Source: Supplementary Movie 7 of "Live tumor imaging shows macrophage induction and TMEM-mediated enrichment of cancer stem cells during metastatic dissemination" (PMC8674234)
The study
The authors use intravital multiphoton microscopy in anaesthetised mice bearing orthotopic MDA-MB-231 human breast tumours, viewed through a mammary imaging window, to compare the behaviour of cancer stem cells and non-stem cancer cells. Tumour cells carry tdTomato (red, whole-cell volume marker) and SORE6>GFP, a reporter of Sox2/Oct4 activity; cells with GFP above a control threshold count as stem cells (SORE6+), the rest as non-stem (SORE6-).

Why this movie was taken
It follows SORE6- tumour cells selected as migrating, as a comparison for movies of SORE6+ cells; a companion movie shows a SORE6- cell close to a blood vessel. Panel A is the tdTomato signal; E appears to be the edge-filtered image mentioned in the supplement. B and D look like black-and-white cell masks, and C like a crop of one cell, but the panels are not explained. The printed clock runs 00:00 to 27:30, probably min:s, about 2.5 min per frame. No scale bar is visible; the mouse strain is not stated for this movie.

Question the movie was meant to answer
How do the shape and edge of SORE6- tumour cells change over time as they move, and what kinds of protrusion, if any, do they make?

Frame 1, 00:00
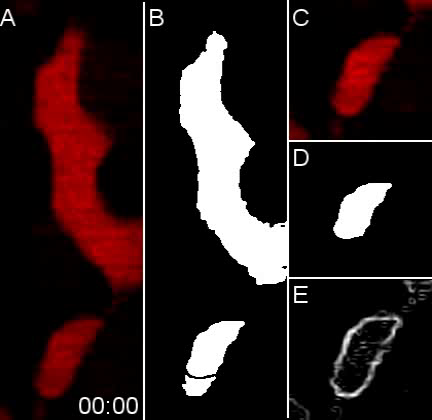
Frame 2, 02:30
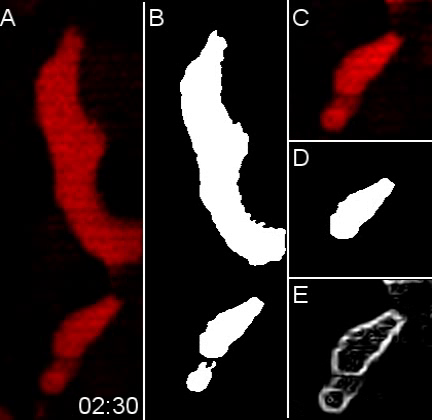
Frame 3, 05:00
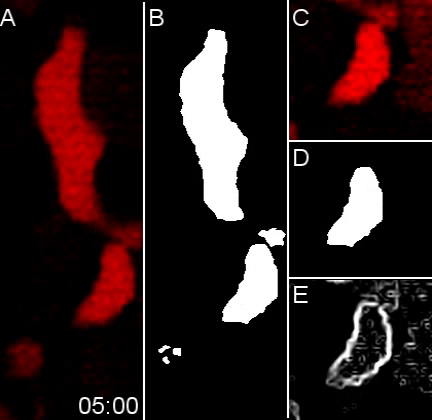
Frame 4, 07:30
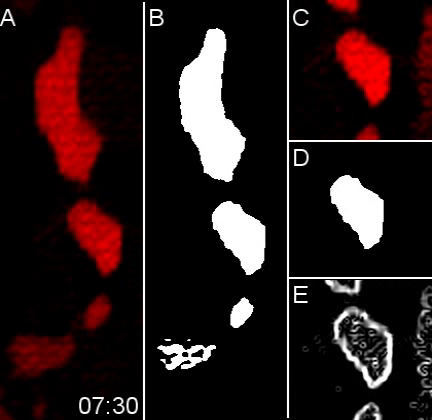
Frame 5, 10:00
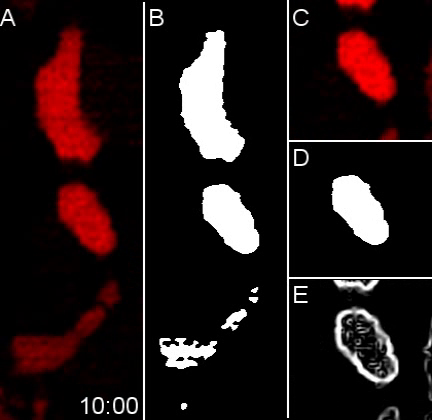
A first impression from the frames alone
Successive cells take on the same side shoulder in the same place. Seen: the neighbour bulges on one flank near its far end, and the body there from 20:00 to 25:00 has a similar bulge in nearly the same place. Inference: a fixed cavity or matrix gap may mould whichever cell occupies it, so part of the measured shape would belong to the tissue, not to the SORE6- state. The alternative is that the late body is partly or wholly the neighbour.

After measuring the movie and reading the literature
A bulge reappears in place as cells pass
On the one path filmed here, a side bulge first shown by the leading tumour cell disappears and then comes back at almost the same place when a body, probably but not certainly the next cell, moves in, which suggests but does not prove that the path gives cells part of their shape.

Three things cannot be tested here: whether the late body is a second cell, whether a wall exists, and whether a second path behaves alike. This is one path in one field. Movies 8, 9 and 13 offer no usable repeat, and Movie 2 shows the same cells.

What is seen is clear. A long red neighbour fills the top of the path and a smaller cell follows. The neighbour's left edge steps outwards at y=58-61 in all of frames 1-7. At 17:30 the top has dropped back and the shoulder is gone. As a body advances again, the step returns at y=61-64 in three of four later frames, within 2-3 pixels of the first edge; the step is about 26 pixels high. From 20:00 to 25:00 the tip moves 11 pixels, the flank about 2. A right-hand bulge keeps its position in all 12 frames while shrinking. So the bulge is tied to place more than to the moving body.

Several measurements weaken this. Between 3% and 13% of arbitrary shifts match as well. The follower's taper at 05:00 fits the late edge too, and its own 17:30 edge carried forward fits 20:00. Frame 12 fits poorly. Lying inside the first outline is not special: 10-22% of shifts do so. A cell on the right moves 4-7 pixels; if that were whole-field drift, the match would fall to chance. Two landmarks on the left do not share that motion in the late frames, so I think it local, but the noisy collagen signal cannot settle it.

Identity is the main gap. The authors' arrowheads call the late body the follower, and its mask area and smooth advance agree. Yet the two bodies touch at 17:30, the authors' mask is cut there, and late brightness leaves room for a neighbour contribution.

My inference is that surroundings confine each occupant. A rigid collagen cavity is not shown: the collagen channel is speckle and the occupied width shrinks.

The paper uses these cells for speed and absence of spikes. Its figures do not compare outlines by place, and the centred panels remove that information. Shape and track adjusting to each other is known in engineered collagen channels (PMC9110550). What remains new is one living-tissue example, useful mainly as a caution when scoring cell shape.

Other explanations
(1) The late body is substantially the neighbour's remnant: 0.3. For: the gap at y about 90 in frame 7 matches the authors' mask cut at y=95 in frame 8; the frame-8 pieces (803+1185 px) equal the frame-9 upper body (1981 px); late area exceeds the tracked body alone. Movie 2 summed intensity late (763-843) also exceeds the tracked body alone (620-645 at frames 4-5), against 861 for both in frame 7. Against: the dip at the cut is 8%, below the single-cell 95th percentile (8.8%), so no boundary is resolved; the remnant was shrinking. If true, 'successive cells' falls, though the shoulder still re-formed in place.

(2) A front that stays still while the rear withdraws: likely for frames 1-7, so those 7 frames alone do not show moulding. It does not explain the return at frames 9-11.

(3) Generic taper or chance: 0.25. For: the frame-3 and frame-8 fits and shift nulls. Against: shoulder height and both-flank agreement.

(4) Drift or export artefact: 0.1. For: right-hand cell moves 4-7 px. Against: two left landmarks stay within 0-4 px at frames 9-12; same shape in two exported movies.

(5) What the confinement is (collagen gap, vessel or lymphatic lumen, unlabelled cells): cannot tell.

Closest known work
- PMC9110550 (opened, passages), nearest: cancer cells in laser-cut collagen channels adjust their own shape and the track width to each other. Same principle; in vitro, straight engineered tracks.
- PMC10753497 (opened, passages): cells adapt to pre-existing clefts; cites in vivo tracks of about 0.5-30 µm. In vitro melanoma.
- PMC6176993 (opened, passages): intravital breast tumour invasion guided by stromal interfaces. Same tissue; no repeated outline in passages read.
- PMC8234170 (opened, passages): fast tumour cells on thin fibres, with cell-intrinsic nuclear deformation even without restricting pores; points partly the other way.
- PMC3908591 (breast tumour streaming, cited in the review file): could not be opened, so unchecked.

Left as new: one intravital example of a local outline re-forming in place after it was lost. The principle is not new. No such overlay was found in 6 searches.

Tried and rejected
- Whole-patch phase correlation for drift failed (jumps of about 52 px); replaced by local correlation. The lower part of the stationary cell gave no usable fit.
- Containment as strong evidence: withdrawn, since 10-22% of shifts do as well.
- Collagen wall: speckle only.
- Summed intensity for identity: leans towards some neighbour contribution, but brightness rises with time.
- Hidden boundary in frame 8: not above within-cell noise.
- Panel D shape near 17:30: area goes 1764, 1166, 1957 px because of a mask cut.
- Movies 8, 9, 13: no usable repeat.

